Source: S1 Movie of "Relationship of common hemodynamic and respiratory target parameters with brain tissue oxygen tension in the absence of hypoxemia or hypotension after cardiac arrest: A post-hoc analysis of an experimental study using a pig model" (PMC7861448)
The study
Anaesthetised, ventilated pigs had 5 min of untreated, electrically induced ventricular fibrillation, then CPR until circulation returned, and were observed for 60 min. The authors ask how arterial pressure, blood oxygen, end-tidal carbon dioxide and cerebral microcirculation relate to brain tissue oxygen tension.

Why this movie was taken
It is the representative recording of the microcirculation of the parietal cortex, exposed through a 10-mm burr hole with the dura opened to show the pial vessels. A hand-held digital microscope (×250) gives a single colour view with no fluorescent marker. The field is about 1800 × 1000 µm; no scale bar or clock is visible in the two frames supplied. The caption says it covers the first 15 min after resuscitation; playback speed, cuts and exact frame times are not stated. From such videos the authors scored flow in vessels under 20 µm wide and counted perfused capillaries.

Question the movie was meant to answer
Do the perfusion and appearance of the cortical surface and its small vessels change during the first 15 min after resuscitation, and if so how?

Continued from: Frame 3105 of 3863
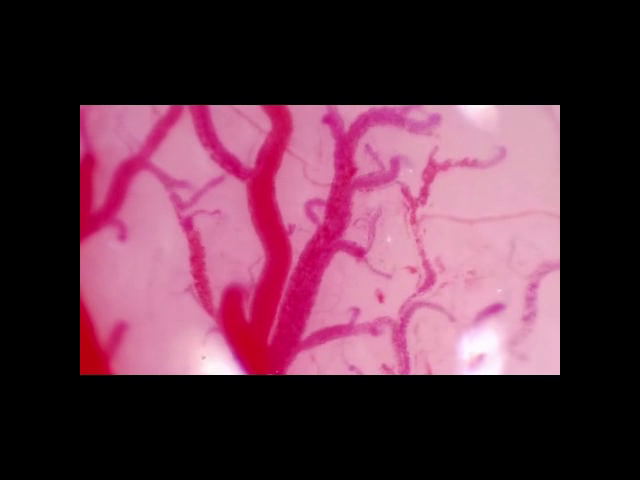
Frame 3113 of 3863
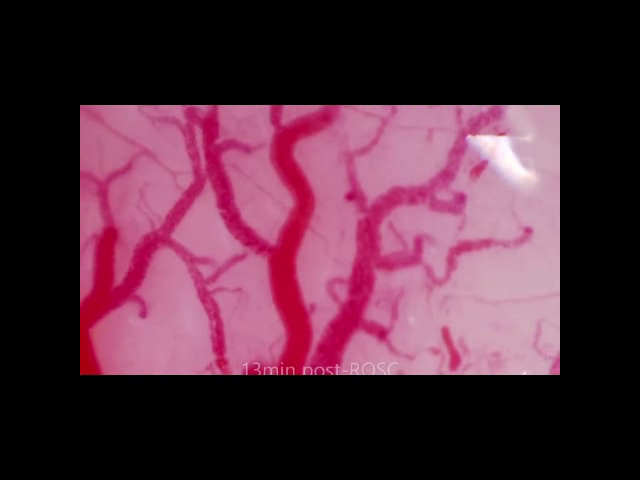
Slow, aggregated red-cell flow persists in the cortex's small veins at 13 minutes, and filling of the branch beyond the right trunk's loop has been redistributed in the minute hidden by the cut. Its hooked limb changes from separate beads to a nearly continuous column reaching the tip and joining toward that loop. Its descending stem instead loses most of its red cells, leaving a faint path and a short, dense, bright, isolated segment lower down. The same stem held the same kind of isolated plug at 30 s, so it is probably a low-pressure link that loses through-flow whenever inflow is poor. A clot is not shown.

The right trunk, left limb of the middle trunk and left lower branch remain granular, unlike the smooth, bright middle trunk, which supports unequal flow. The right trunk looks less bluish, but the tissue hue changes too, so reoxygenation is unproven.

The thin sideways arteriole is fainter again, so the refilling seen a minute earlier did not last. The crossing arteriole can be traced again, at under 20 µm, still far thinner than in the first minutes. The middle trunk's calibre holds, and the upper branches newly in view reflect the field shift, not recruitment.

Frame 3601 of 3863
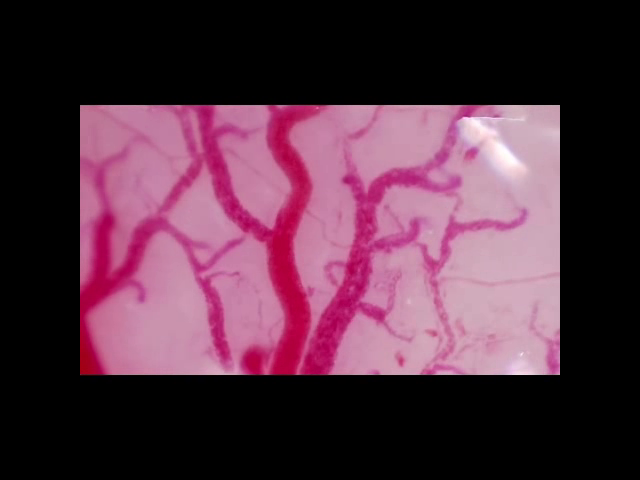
Forward venous drainage returns in spurts between 13 and 15 minutes. At the start of the 13-minute clip, clumps in the hooked branch, the right trunk's loop and the left lower branch still edge upstream; they then stop and move downstream at increasing speed. The dense packing in the hooked limb travels round its bend to the junction nearest the loop, as drainage toward the right trunk requires. The isolated segment in the descending stem backs up about 30 µm, then slides more than 100 µm down and away, so it was a movable red-cell plug and not a fixed clot. In the 14-minute clip the columns begin almost still and again accelerate forward, and the stem now carries a grainy column.

The probable arterioles follow the same rhythm: within each clip the crossing and sideways vessels nearly double their contrast, then are faint again a minute later, without widening much beyond 20 µm. Fluctuating inflow, from unstable pressure or vasomotion, would explain both; handling of the microscope at each recording might also.

The left lower branch fills more evenly. The right trunk's side branches look bluish beside the redder middle trunk, consistent with persistent slow transit. The middle trunk narrows slightly, to about 104 µm.

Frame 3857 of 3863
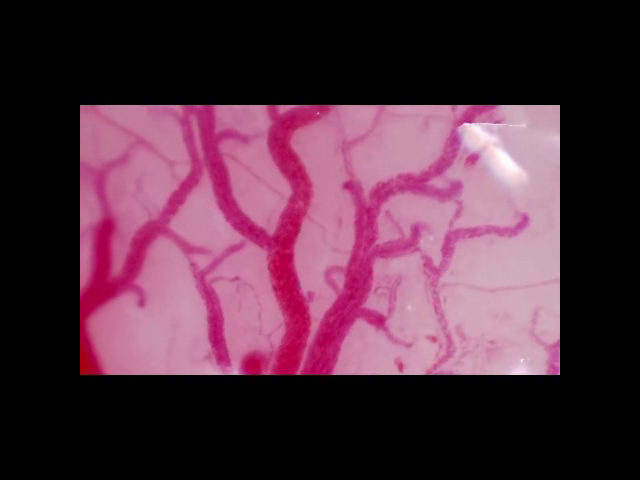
Venous drainage is forward and faster in the small cortical veins by the 15-minute label, but the arterioles have not reopened. Clumps in the hooked branch, its descending stem, the right trunk's loop and the left limb all move downstream, most of them quicker than a minute before, until in the left limb they become too fast to follow. The right trunk's coarse grain accordingly draws out into streaks and then a finer texture. The oblique left branch changes from dense packets with pale gaps to a continuous column, and the thin tributary above the right trunk rejoins. So the venous reversals of the previous minutes have ended for now.

The middle trunk does the opposite: its smooth column turns granular and gathers pale flecks, and its contrast and width fall to about 98 µm. It probably carries fewer red cells, with more plasma between them; slower flow is possible, but its texture cannot be tracked. It can no longer be taken as the steadily well-filled channel, although it stays redder than the right trunk.

The crossing and sideways arterioles remain near 20 µm and pale, little changed through the clip. Recovery of flow is therefore partial, with inflow probably still restricted.

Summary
Pial arterioles set inflow to the cortex, and venules return blood whose hue reflects how much oxygen the tissue removed. The film is a series of short clips about a minute apart. Over the first 1-2 min after resuscitation, the initially bluish venular trunks probably reoxygenated and an emptied small stem refilled. The circulation then became fuller: the middle trunk widened from about 95 µm at 30 s to about 123 µm at 7-8 min, neighbouring trunks by 15-25%, and the thin crossing arteriole from about 31 to 36 µm. From 8-9 min the probable arterioles narrowed, to about 22 µm at 10 min, and almost lost their red cells at 11 min. The middle trunk shrank to about 109 µm and later 98 µm. Small-vein flow became slow and clumped, nearly stopped at 10 min, ran backward in several branches at 11-12 min, and resumed forward in spurts from 12 to 15 min.

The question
Yes, appearance and perfusion both change. Frames 1 and 729 show early reddening and filling, frames 729 and 2161 a full, oxygenated surface, frames 2409 and 2681 collapse of arteriolar filling with granular veins, and frames 3601 and 3857 partial return. This fits early hyperaemia followed by hypoperfusion. A review places hyperaemia at 5-30 min and hypoperfusion from 30 min (PMC5561008), so this fall is early. Flow direction can be followed only once clumps appear; the faster flow before 9 min is unmeasured. There is no pre-arrest baseline, and colour, focus and field shifts interfere. Lasting capillary loss is not shown, since the slender loops, unseen at 11 min, are visible again, though beaded, at 15 min. One animal cannot establish a general pattern.

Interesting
1. Arterioles and venules both shrink, arterioles proportionally more and mostly between 9 and 11 min. I am confident the blood columns narrow, less so why: vasoconstriction, or lower pressure emptying thin vessels. In pigs 30 min after a longer arrest, intrathecal nitroprusside widened pial arterioles and raised flow scores and cortical oxygen (PMC11778705), which makes tone plausible. Wall-labelled imaging with simultaneous pressure and carbon dioxide, then a topical vasodilator, would test it.

2. Venous flow reverses together in several branches while the left limb of the middle trunk keeps draining forward, and forward flow returns as the arterioles regain contrast. I am confident of the direction, moderately that inflow drives it; swings in venous pressure or pressure from the hand-held microscope are alternatives. Continuous recording with airway, arterial and venous pressure traces would separate them.

3. The stem beyond the right trunk's loop holds an isolated red-cell plug at 30 s and again at 13 min, and the second one slides away when flow resumes. It looks like a link that fails whenever inflow is poor, not a clot. Labelled plasma and platelets would show whether plasma still passes.

